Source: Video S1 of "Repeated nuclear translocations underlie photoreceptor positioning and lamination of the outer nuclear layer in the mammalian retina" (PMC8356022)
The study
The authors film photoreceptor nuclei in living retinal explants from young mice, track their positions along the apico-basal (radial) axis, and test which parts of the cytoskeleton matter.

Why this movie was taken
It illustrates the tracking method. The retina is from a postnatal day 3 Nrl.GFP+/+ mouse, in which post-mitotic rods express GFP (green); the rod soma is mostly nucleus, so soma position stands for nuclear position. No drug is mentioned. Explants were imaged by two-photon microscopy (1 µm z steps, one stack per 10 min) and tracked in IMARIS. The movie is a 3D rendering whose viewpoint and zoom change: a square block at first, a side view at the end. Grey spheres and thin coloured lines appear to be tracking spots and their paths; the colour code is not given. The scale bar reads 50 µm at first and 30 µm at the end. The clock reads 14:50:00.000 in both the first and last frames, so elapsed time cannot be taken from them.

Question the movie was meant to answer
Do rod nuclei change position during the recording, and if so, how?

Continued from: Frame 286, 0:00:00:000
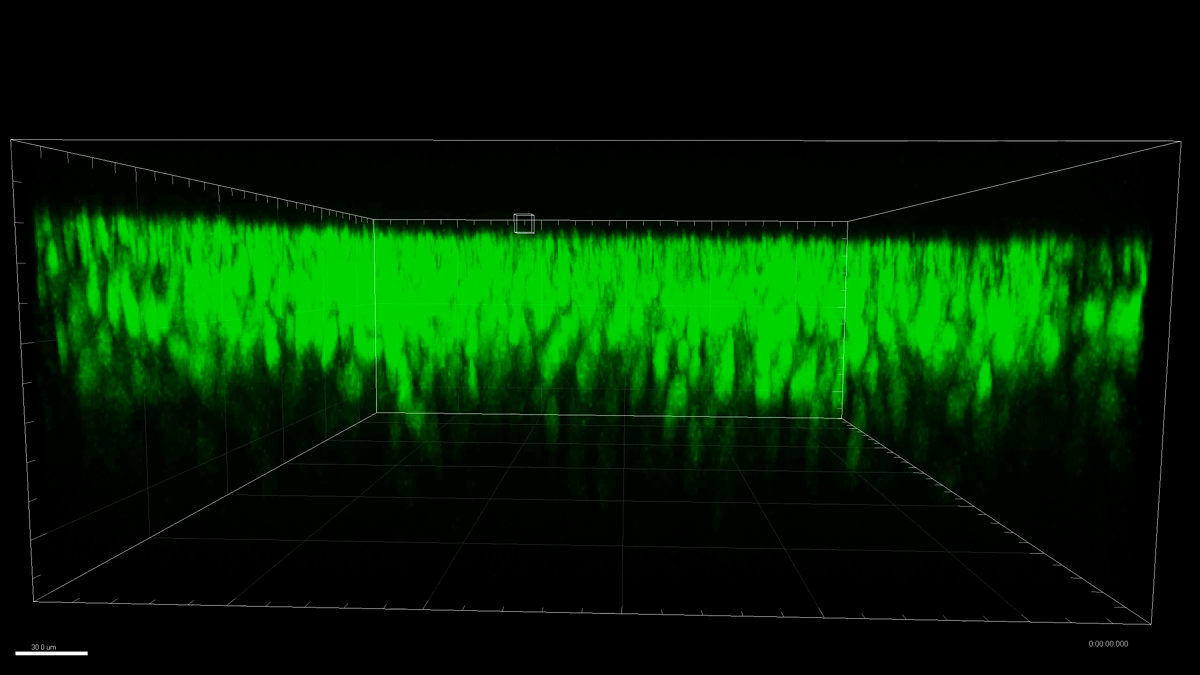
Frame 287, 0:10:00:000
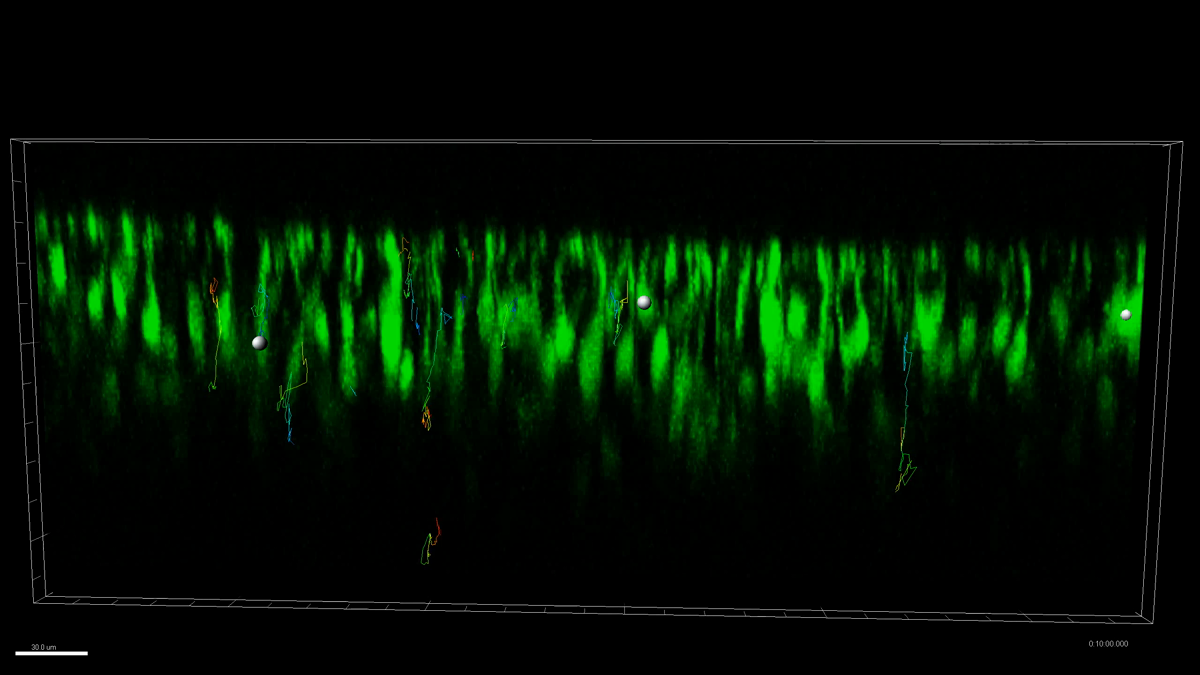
The tracks give the first direct evidence that individual rod nuclei move, and that they move mainly along the radial axis. The clock now runs forward, but these paths cannot be 10 minutes of travel; they are probably whole-recording tracks drawn in advance. Several span tens of micrometres apico-basally with little sideways spread, as expected for nuclei sliding within slender radial processes.

Long straight stretches alternate with tight tangles. With one position per stack, that suggests bursts of fast translocation separated by pauses or jitter. One tracked soma sits at the end of its path, which would fit colouring by time. If so, some rods travel apically and others basally, so uniform tissue drift cannot explain them. Playback must confirm this.

The band seems sparser because only a thin slice is rendered, not because rods were lost. It resolves elongated somata stacked at several depths, some joined to thin, process-like strands.

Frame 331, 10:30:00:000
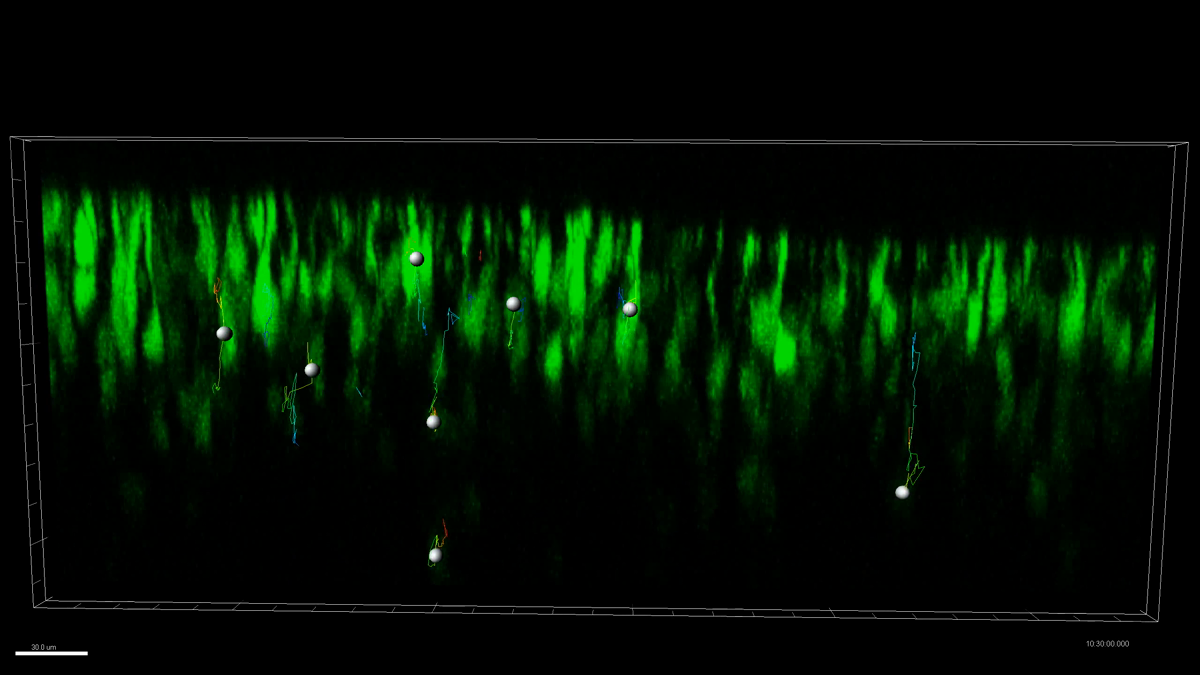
Playback confirms that individual rod nuclei move radially in both directions. The isolated nucleus far to one side lingers in the band from about 3:20, then travels basally by roughly 30 µm between 5:30 and 8:50, judged by the ruler on the slice's own face because the corner scale bar does not fit this near plane, and slows. A central nucleus makes a similar basal run of about 25 µm from 5:30 onward, while a close neighbour climbs about 13 µm apically over nearly the same time (5:00–6:45). Bulk flow of the tissue cannot send neighbours opposite ways, so cell-autonomous force, perhaps from microtubule motors or actomyosin, or local displacement by neighbours must contribute.

Apical travel is just as clear elsewhere. A nucleus starting below the band rises about 19 µm in uneven steps from 3:40 to 10:30, and another, nearly still from 8:20, jumps about 14 µm apically after 9:50.

Some shifts are not nuclear: several nuclei dip together around 7:00–8:50 and rise together by 10:30, when the local apical edge also sits higher, suggesting tissue drift. The central nucleus stays basal through that rise, so its run is real. Position along each path advances with time, supporting time-coded tracks; spheres that shrink, vanish or return probably mark track limits or nuclei crossing the slice's faces, not dying cells.

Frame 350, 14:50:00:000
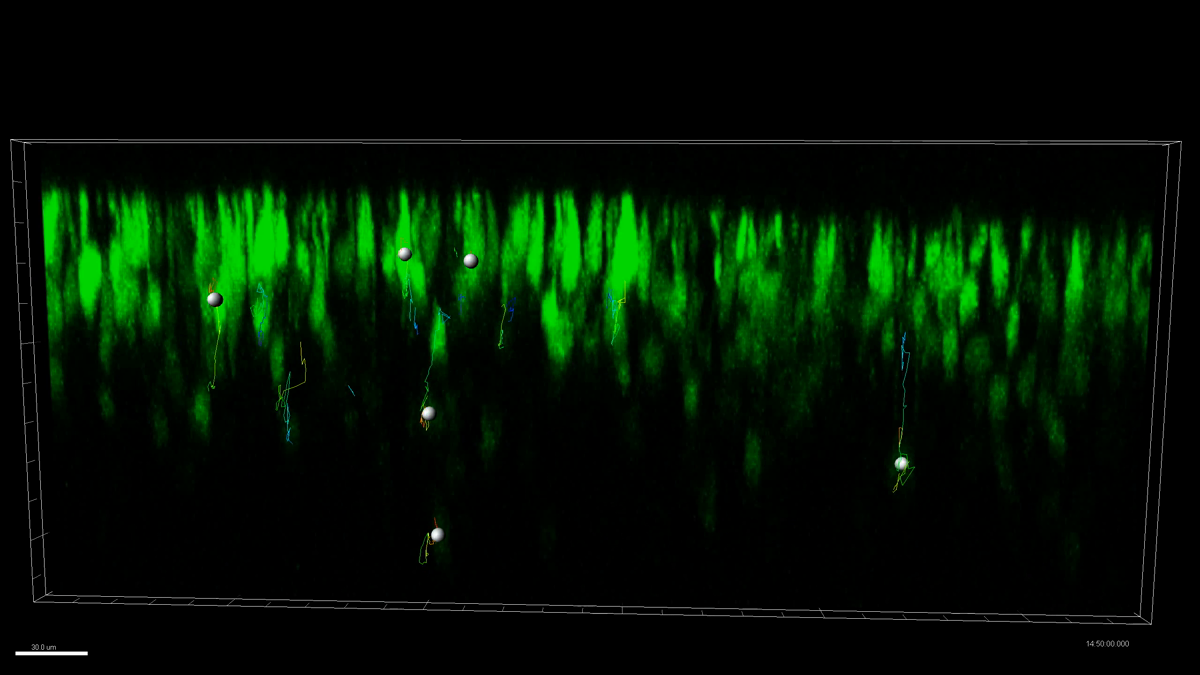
Rod nuclei keep moving radially to the end of the recording, in shorter steps and still in both directions. The nucleus that had just begun to jump apically from below the band climbs a further 9 µm or so by about 11:30 while the apical edge above it rises only 1–2 µm, then levels off, so this looks like real movement that ends in a pause.

The far-side nucleus that ran basally also reverses. It rises about 16 µm by 13:00, then slips back about 9 µm. Its local apical edge ends about 5 µm higher, so tissue drift explains most of the 7 µm net change but not the whole excursion. The last basal slip is partly shared: all the tracked nuclei drop 2–3 µm together around 14:30. The central basal nucleus stays within a few micrometres of its new depth, so its earlier run ended in a lasting halt.

Nearby rods therefore behave differently at the same time, as expected if motors or local crowding act on each nucleus intermittently, though the movie cannot separate these. Meanwhile GFP signal within about 20 µm of the apical edge rises by roughly a quarter and deeper signal does not, which could mean nuclei gathering apically, rods accumulating GFP, or drift changing which cells lie in this slice. The band persists despite this traffic.

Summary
Post-mitotic rods form a dense Nrl-GFP band against the presumed apical surface, with a ragged basal fringe of separate, dimmer somata. Their shared radial elongation, partly exaggerated by axial blur, fits cells confined to slender apico-basal processes. The opening rotation holds one time point (14:50) and shows no movement. The clock then runs backwards to 0:00, and the layering is present throughout.

Forward playback through a thin slice shows individual nuclei moving within this stable layer. Sizes here use the ruler on the slice's own face, since the scale bar belongs to a deeper plane and would overstate them. A far-side nucleus pauses in the band, runs about 30 µm basally between roughly 5:30 and 8:50, slows, then after 11:00 rises about 16 µm and slips back about 9 µm. A central nucleus runs about 25 µm basally by 10:30 and stays there, while a close neighbour climbs about 13 µm apically as that run begins. Two others travel apically: one by about 19 µm in uneven steps from 3:40 to 10:30, one by about 23 µm between 9:50 and 11:30. Some shared shifts, around 7:00–10:30 and 14:30, look like tissue drift. Motors, actomyosin or crowding could drive the individual moves; this movie cannot separate them.

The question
Yes: rod nuclei change position, mainly along the radial axis, in both directions and intermittently. Pauses and jitter alternate with faster runs of roughly 12–14 µm per hour in either direction, and at least one nucleus partly reverses. The tracked frames from 0:10 to 14:50 show this; the final frame displays long, narrow radial paths with little sideways spread. Neighbours moving oppositely rule out uniform drift as the whole explanation, although drift inflates some small steps.

The movie answers whether nuclei move clearly, but how they move only partly. Few nuclei are tracked, probably chosen for visibility, so it cannot give the proportion moving or the net direction. It tests no force-generating mechanism. The rotation frames show only layering.

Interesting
First, the longest clear run is basal, away from the layer where rods settle, and partly reverses. Basal excursions may be a normal part of positioning: mouse cone nuclei are also described as shifting basally before returning apically (PMC3465324). They could instead be a passive result of crowding by apically dividing progenitors, as modelled for basal nuclear drift among zebrafish progenitors (PMC7538155). I am confident of the movement, not its cause. Tracking rods together with labelled progenitor nuclei, with and without blocked division, would test this.

Second, the band persists while nuclei enter and leave it, suggesting that opposing traffic roughly balances for most of the 15 hours. I am only moderately sure: newly GFP-positive rods could replace departures, and in the last four hours GFP signal in the slice rises near the apical edge but not deeper. Drift-corrected counts of crossings and new GFP onset would tell.

Third, deep somata are dim. They could be younger rods still accumulating GFP, or older ones dimmed by scattering; I am unsure. EdU birthdating with Nrl immunostaining in sections would separate these. Sparse membrane labelling could also show whether the thin strands beside some somata are apical processes that guide their nuclei.

